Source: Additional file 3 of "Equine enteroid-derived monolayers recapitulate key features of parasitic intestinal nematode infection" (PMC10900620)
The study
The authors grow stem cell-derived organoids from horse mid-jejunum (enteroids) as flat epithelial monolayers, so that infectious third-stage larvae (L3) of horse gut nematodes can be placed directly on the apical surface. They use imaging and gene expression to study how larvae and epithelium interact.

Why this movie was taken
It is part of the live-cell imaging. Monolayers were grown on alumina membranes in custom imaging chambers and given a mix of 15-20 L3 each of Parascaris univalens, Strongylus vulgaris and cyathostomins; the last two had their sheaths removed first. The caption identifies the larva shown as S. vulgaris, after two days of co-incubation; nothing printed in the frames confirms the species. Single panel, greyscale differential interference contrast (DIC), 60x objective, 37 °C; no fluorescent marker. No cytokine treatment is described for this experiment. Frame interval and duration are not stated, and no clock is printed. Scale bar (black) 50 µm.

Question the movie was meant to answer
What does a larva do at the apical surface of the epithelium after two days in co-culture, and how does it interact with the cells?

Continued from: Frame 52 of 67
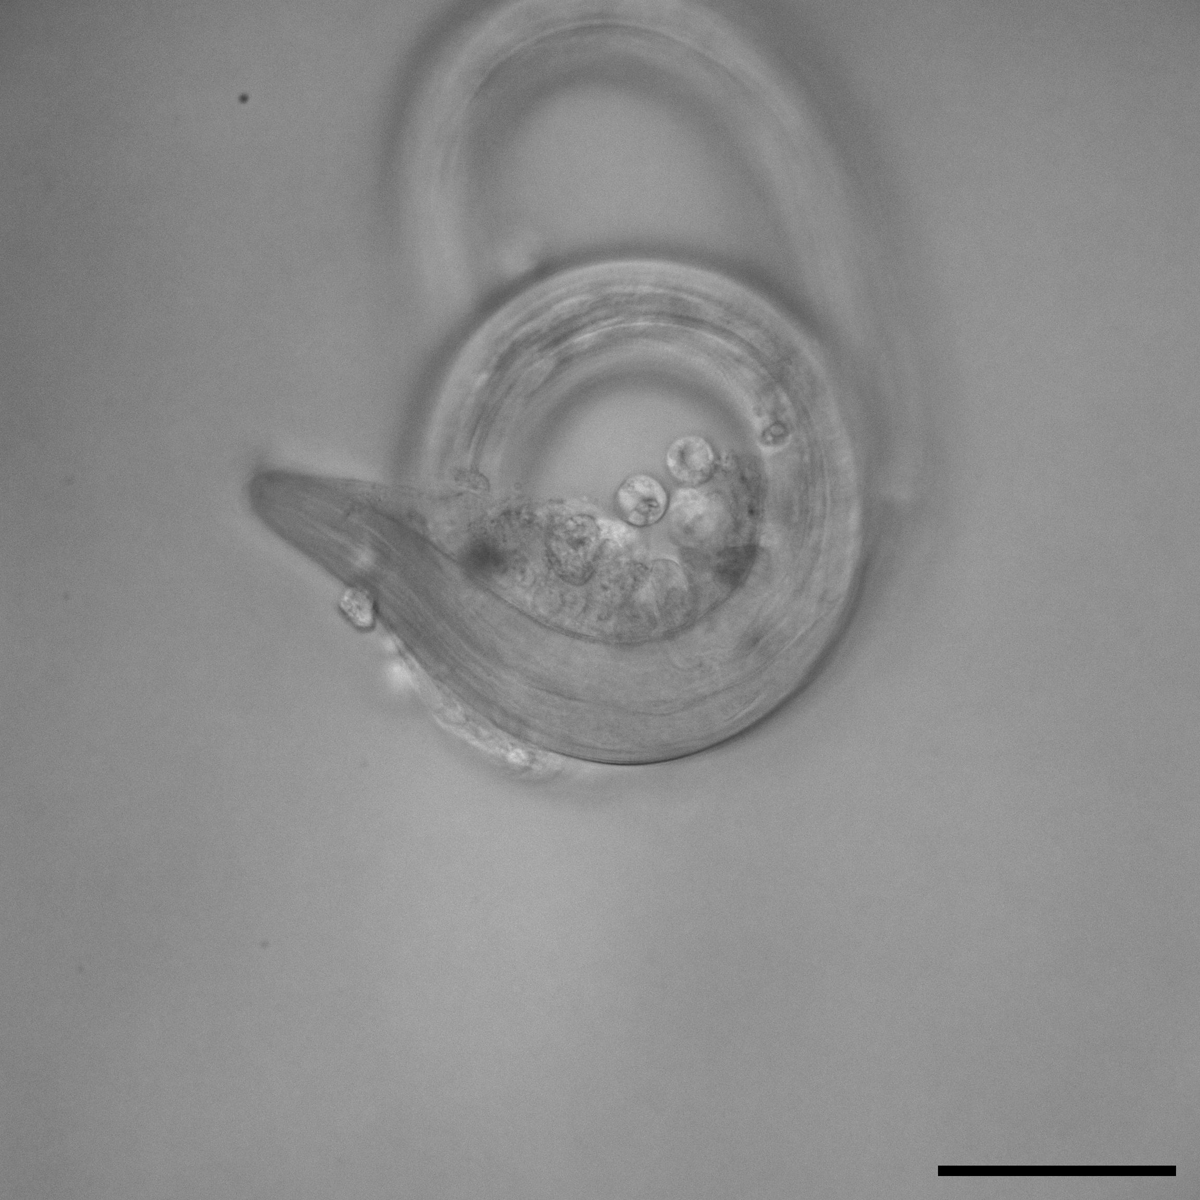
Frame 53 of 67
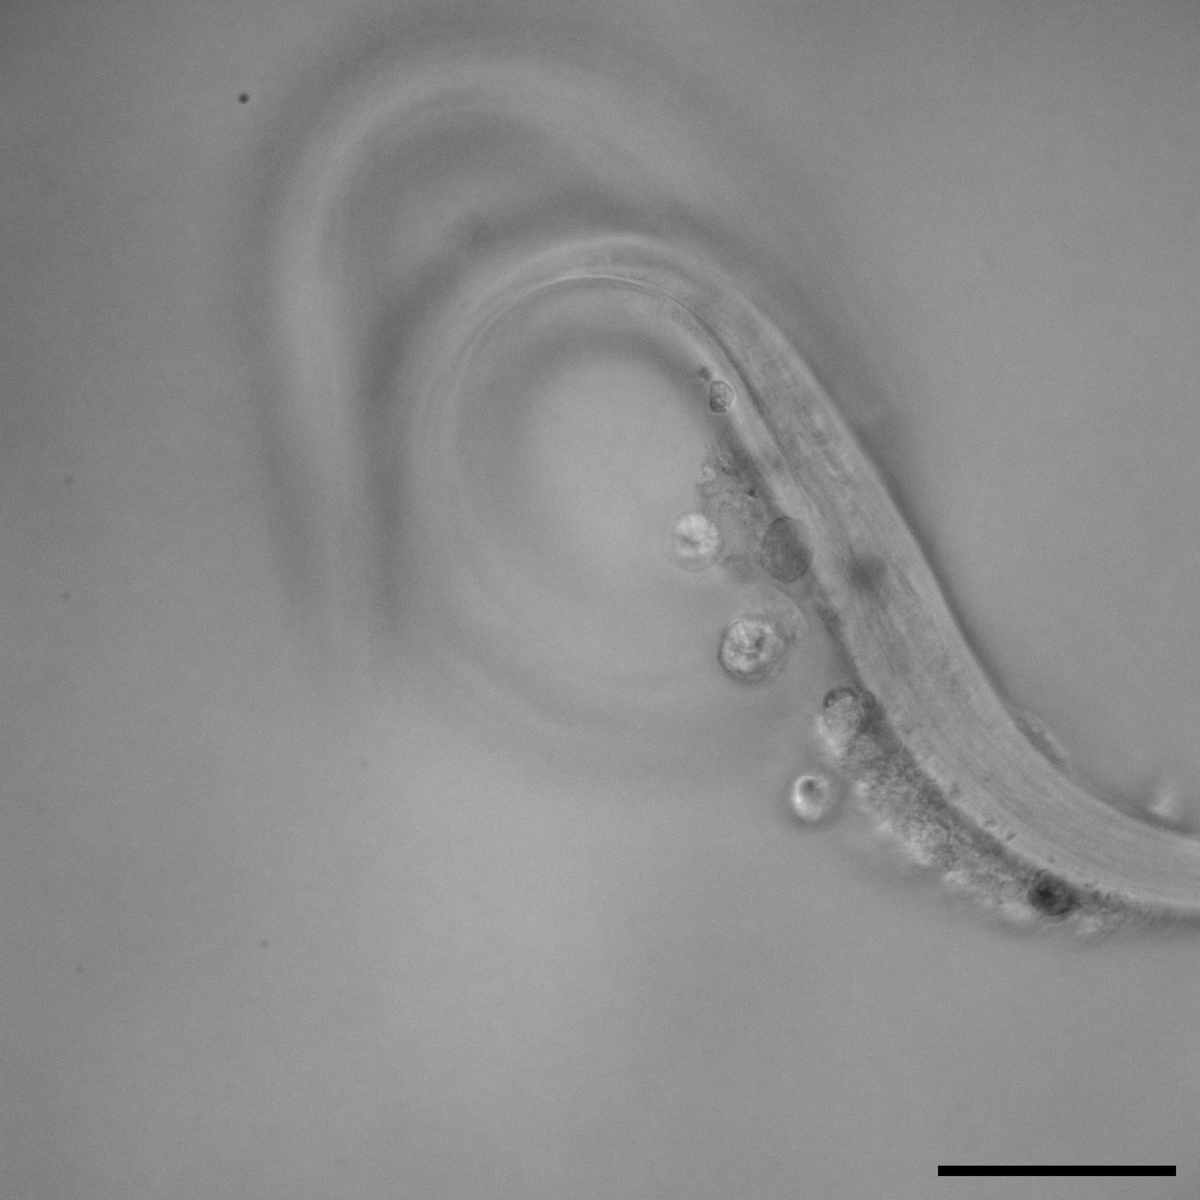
The larva throws its head limb out of the coil in one fast swing, turning the ring into an S. Within a single frame interval, the front moves from beyond one side of the ring to outside the field on the other, carrying the tip at least 200 µm. The inner longitudinal muscles probably relax there, while the opposite muscles shorten to bend the front outward; elastic recoil alone would more likely just straighten it. The mid-body keeps its arch, and the far loop shifts too, so some whole-body rotation may contribute.

Uncoiling stretches the mass into a trail about 150 µm long with its cells apparently in order. It stays on its flank although the front part is now convex, supporting adhesion. Two round cells, if correctly matched, separate from about 13 to 25 µm yet still follow, suggesting stretchy, mucus-like tethers. Veil material persists on the opposite flank, consistent with a collar. Cell outlines survive this pull, but the hidden tip leaves probing and feeding unresolved.

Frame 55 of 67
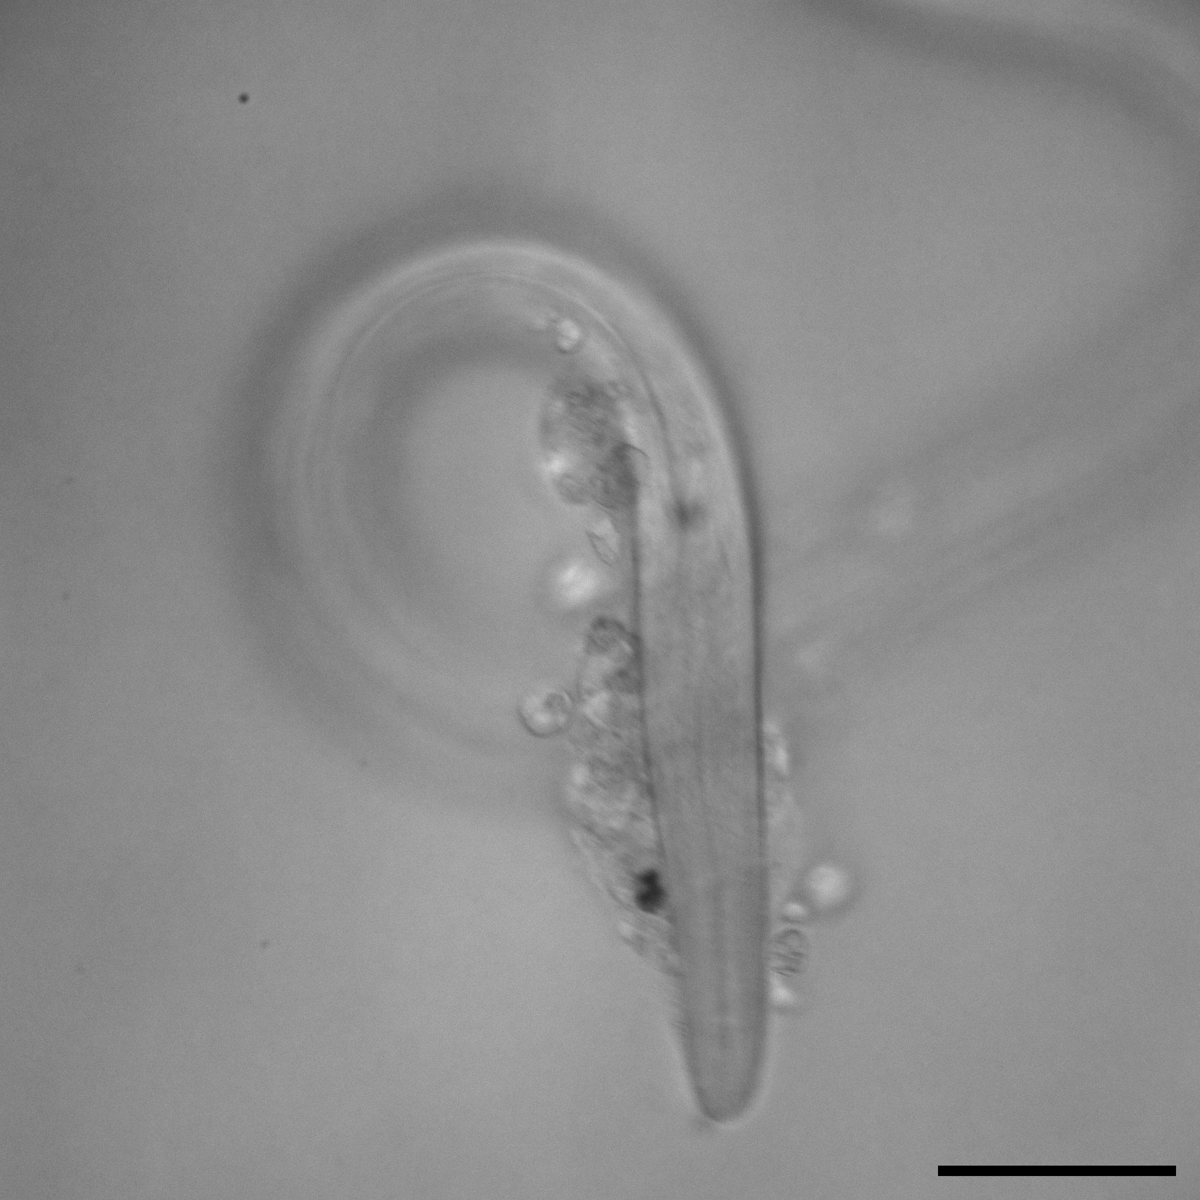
The larva first bends its head limb further outward, then reverses and throws it back alongside the mid-body loop, turning the S into a hook. The outer longitudinal muscles probably hold their contraction briefly, then relax as the inner ones pull the front back. The far limb also flips to the opposite side of the loop within one frame interval, so the body swings or rolls as a whole and this is more than a head movement.

The blunt tip is now nearly in focus and rounded. No cell is resolved on it, but a faint, defocused body lies against its edge and may be the small cell last seen there. Two straight, parallel lines run along the midline, from about 15 to 50 µm behind it. Their central position revives the pharyngeal-lumen reading I weakened earlier, although the mouth remains unresolved.

Cells and veil now flank both sides of the body, starting about 25 µm behind the tip, which is the clearest support yet for a collar. The dark body remains about 50 µm back, and the outlying round cell follows the reversal with its outline intact. At this moment the tip is neither feeding on these cells nor visibly penetrating the sheet.

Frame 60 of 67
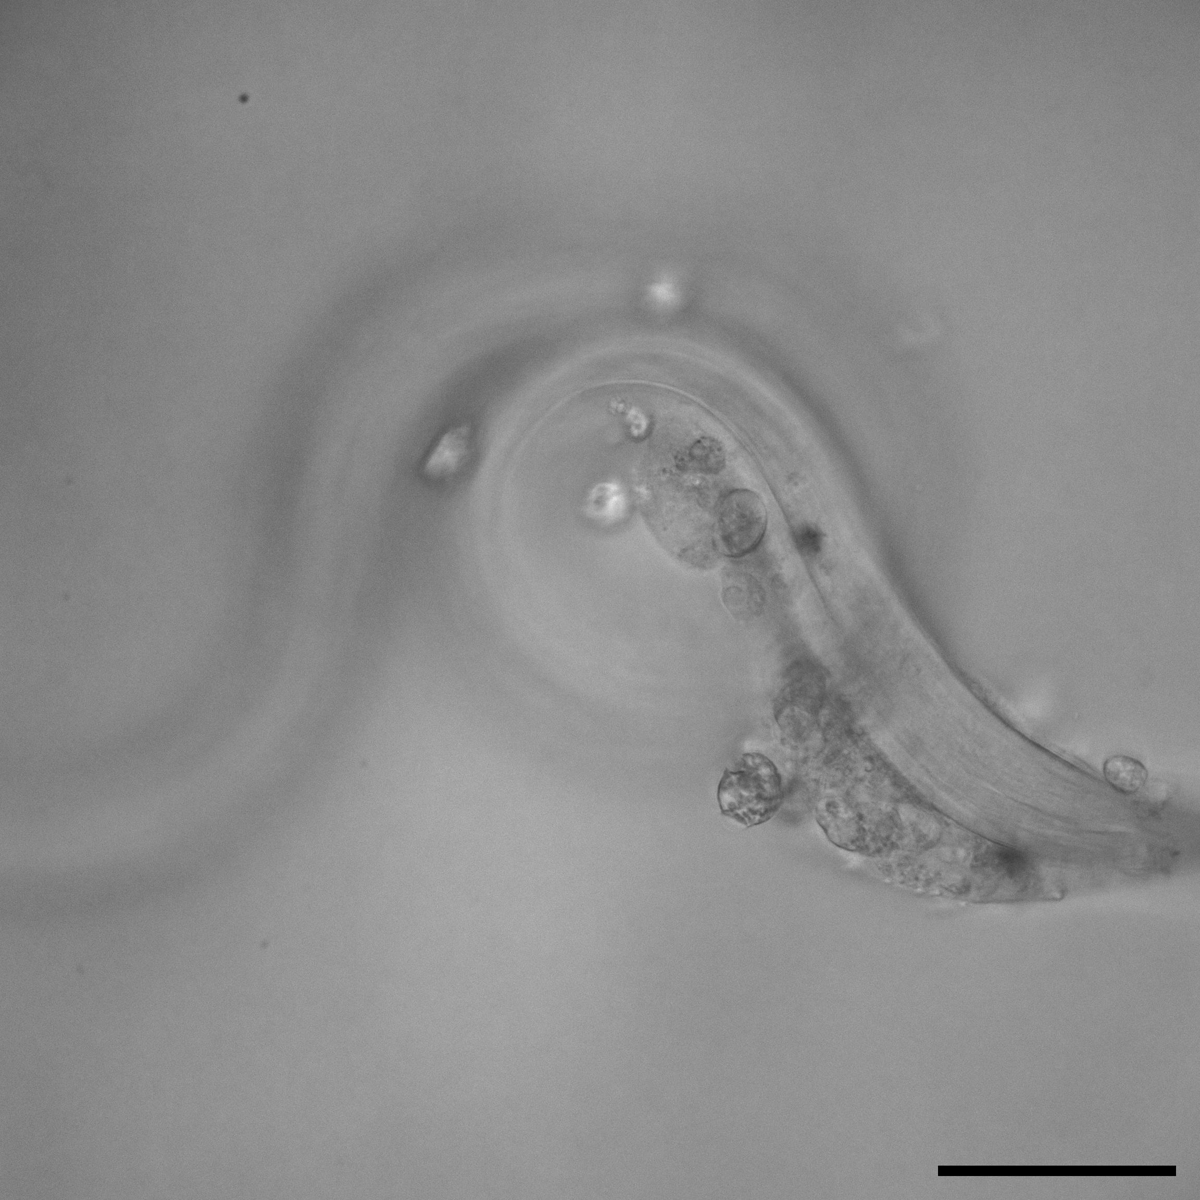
The larva runs another full coiling cycle, fitting a repeated motor pattern. The head limb swings into a U, winds into a spiral about 80 µm across, pauses briefly, then unrolls while the far body keeps the opposite bend. The inner longitudinal muscles probably contract, hold and relax along the front, while muscles on the other side act farther back. During release the front looks foreshortened, so the head probably swings out of the focal plane before extending outward, leaving a wide S.

Coiling packs the granular mass into a smooth-edged disc; release spreads it into a sheet and then a wedge on the same flank. It behaves like a deformable film, probably mucus binding shed cells. A second small dark body stays on the worm roughly 125 µm from the tip, beside a smooth round cell, so parts of the load are firmly held. That cell looks oval during release but round afterwards, through either elastic stretch or viewing angle. A mottled, vacuolated-looking cell nearby may be dying. A rounded cell and a bright blurred body probably also ride the defocused rear limb, so the load is not confined to the front. The in-focus tip looks bare in one view of the coil but has a thin dark cap in the next, possibly a small body stuck there; nothing is seen entering it, so feeding remains unsupported.

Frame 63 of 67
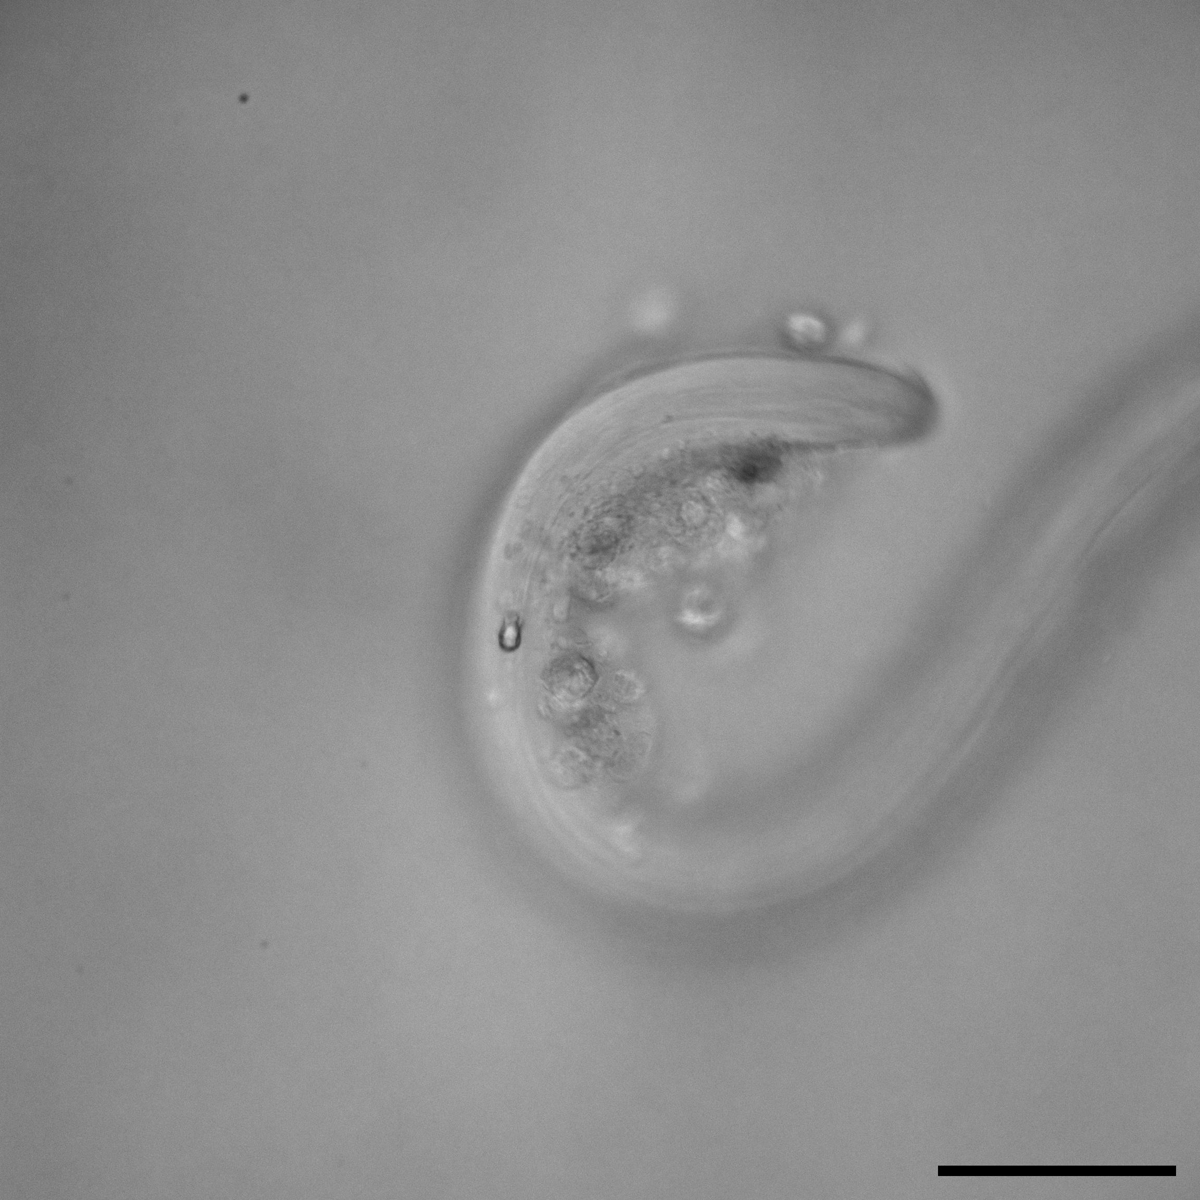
The larva unwinds its rear half, then flexes and swings its front, so the two ends again act in sequence. At first the far limb sweeps around the mid-body from one side to nearly the opposite one, while the head limb straightens and shifts little. Then the loop opens into a hook, and the front bends inward as the tip travels about 130 µm. The mid-body muscles probably relax, then the inner ones shorten near the head; whole-body rotation likely adds to the swing.

The dark body stays 40-50 µm behind the tip, and cells on the outer flank travel too, strengthening firm attachment and the collar reading. The second "dark body" is now probably seen as a refractile particle about 8 µm long, still 15 µm from the smooth cell, so its darkness came largely from defocus. The vacuolated cell joins the mass through a smaller cell, forming a chain.

A rounded body about 7 µm wide caps the blunt tip in sharp focus and is still there as the tip shifts in the next view. It matches the small cell held at the tip in the earlier coil, so it is probably stuck over or beside the mouth. It lies outside the body with a whole, rounded outline, so this is attachment, not ingestion. After the swing the tip is too blurred to tell.

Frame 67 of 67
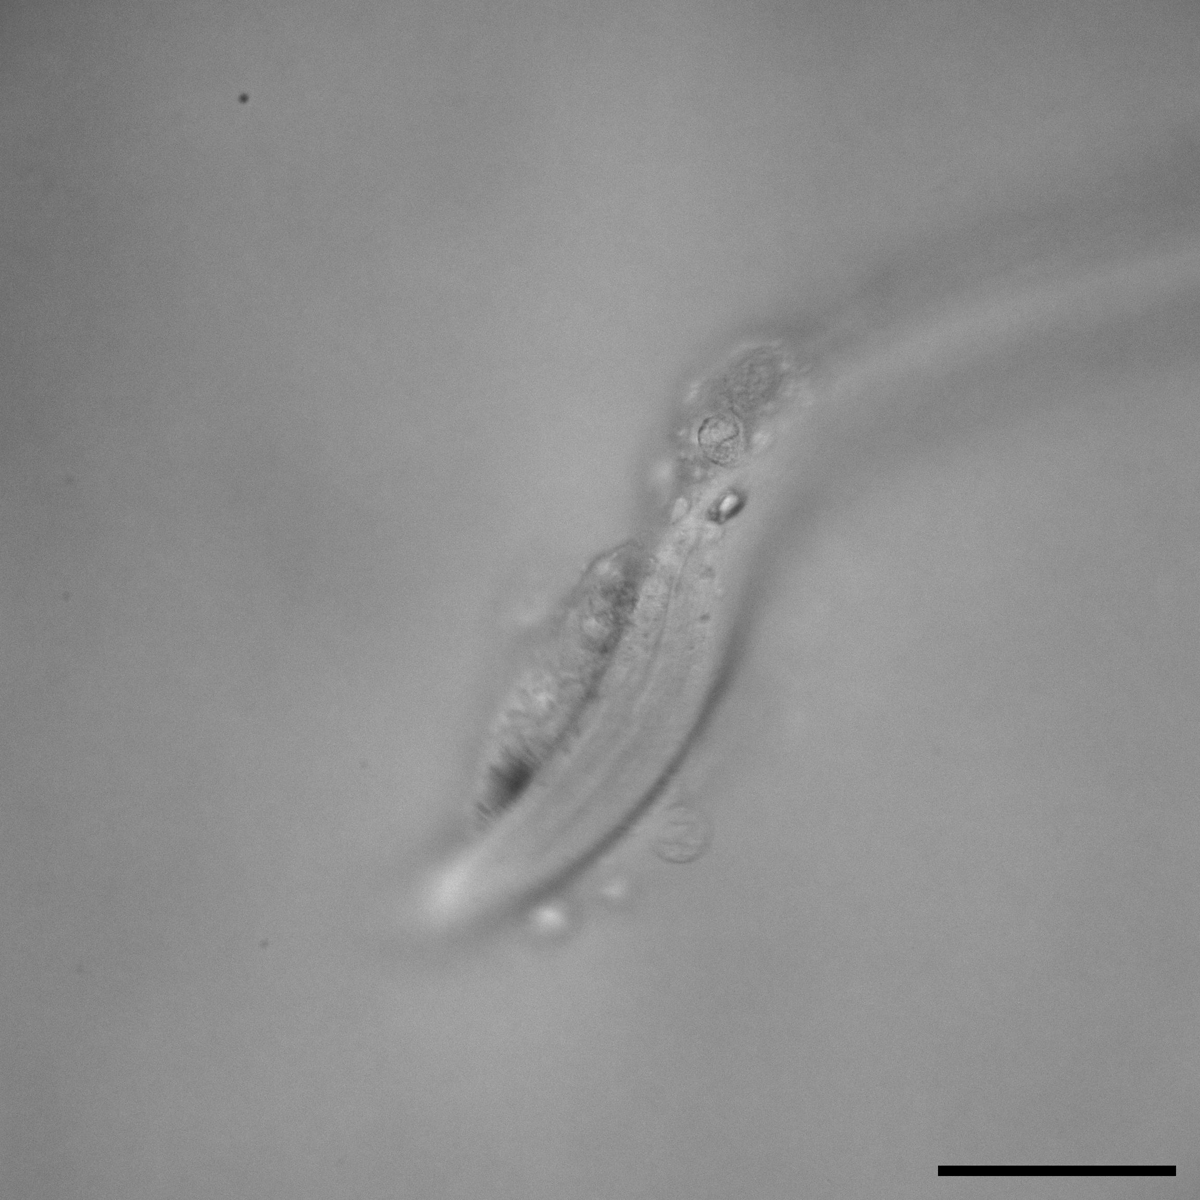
The larva switches from coiling to thrashing. It throws its head limb outward out of the hook, then bends it alternately toward and away from the cell-bearing flank, with the far limb often curving the opposite way. Opposing longitudinal muscles probably shorten in turn, as in nematode swimming. This partly restores the undulation reading I weakened earlier, although the attached refractile particle swings back and forth after the first throw, showing no steady advance.

Outward bends pull the load into two clumps, about 25 µm apart and joined by a thin strip, so it is patchier than one continuous film. The particle stays about 15 µm from its mottled neighbour, supporting firm attachment. On the opposite flank, a 12 µm cell follows through the reversals with its outline intact.

The small body is still at the blunt tip: it shows as a blurred spot, then beside the tip, then as a rounded cap about 7 µm wide when the tip sharpens. It has thus probably stayed stuck through opposing swings without shrinking or entering the mouth. The tip blurs again in the final view, so its fate is unseen. The movie thus ends with a vigorous larva carrying probably shed epithelial cells; feeding, penetration or damage to the intact sheet remains undemonstrated.

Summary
The movie shows an exsheathed larva (*S. vulgaris* by caption) moving vigorously and carrying a load of cells. No clock is shown, so times are frame numbers. Longitudinal muscles probably bend the body against the pressurised body cavity and elastic cuticle, since a nematode has no circular body-wall muscles. The larva hooks and coils (frames 1-4), then swings its probable head end through open loops and a brief S (5-12). It winds into a spiral (15), unrolls from the tip (18), makes one more sweep and rests through most of frames 27-40, with one small head twitch (34). It then coils again (43-52), whips outward (53), reverses (55), repeats the coil (60) and ends by thrashing (67).

Rounded cells and granular material follow the body throughout, gathering during coiling and trailing during extension. They are probably shed epithelial cells held by mucus, and veil material and cells on the opposite flank suggest a patchy collar. A small particle and its neighbouring cell stay 14-20 µm apart from frame 4 to 67, so this part of the load is firmly held. Several cells keep distinct outlines under this pull. From frame 43 a body about 7 µm wide also sits at the head tip.

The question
The movie answers this partly. After two days the larva is alive, coils, rests and thrashes, and carries probable epithelial cells and granular material on its body. Frames 4-7 show them moving with it, 15 and 52 show them on both flanks, and 53 and 67 show attachment surviving fast swings. The sharp tip is bare in frame 5, but a small rounded body lies at it in 43-48, 61-62 and 64-66. If it is one body, it has stuck over or beside the mouth; its size does not change, and no ingestion is seen.

The movie does not show how the cells came loose. The larva may have detached them, or picked up cells already shed. The intact sheet is never resolved, whereas cell outlines show in the companion *Parascaris* movie, so this larva is probably viewed above the epithelium. Probing, penetration and epithelial damage cannot be judged, nothing in view marks the chamber, so net travel cannot be measured, and one larva without a control cannot show what is typical.

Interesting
1. Cells cling to the cuticle most densely along the front half, while a few blurred bodies ride the rear limb (16-42, 57-62). The *Parascaris* larva in the companion movie carries no comparable load. Mucus, a sticky cuticle or larval secretions could cause this. I am confident of attachment but unsure of its cause, or of whether the tip body is there by chance. Mucin, epithelial and viability stains, with live, killed and sheathed larvae compared, would test it.

2. Coiling repeatedly starts at the tip and spreads backward, and unrolling can follow the same order (15, 18, 43, 60), with a long rest between bouts. This could be a motor programme for searching, or a response to poor traction. I am fairly sure of the sequence, less of its purpose. Timed curvature tracking on the epithelium, bare membrane and gels would help.

3. The intestinal cells remain densely granular (1, 2, 9), so stored reserves may persist after two days. I am moderately sure of the granules but not of their content. Hookworm L3 resume feeding after 36 h with intestinal epithelial cells (PMC5731058), so this larva might too. Lipid and glycogen staining over time, with fluorescent tracer uptake, could separate retained reserves from feeding.

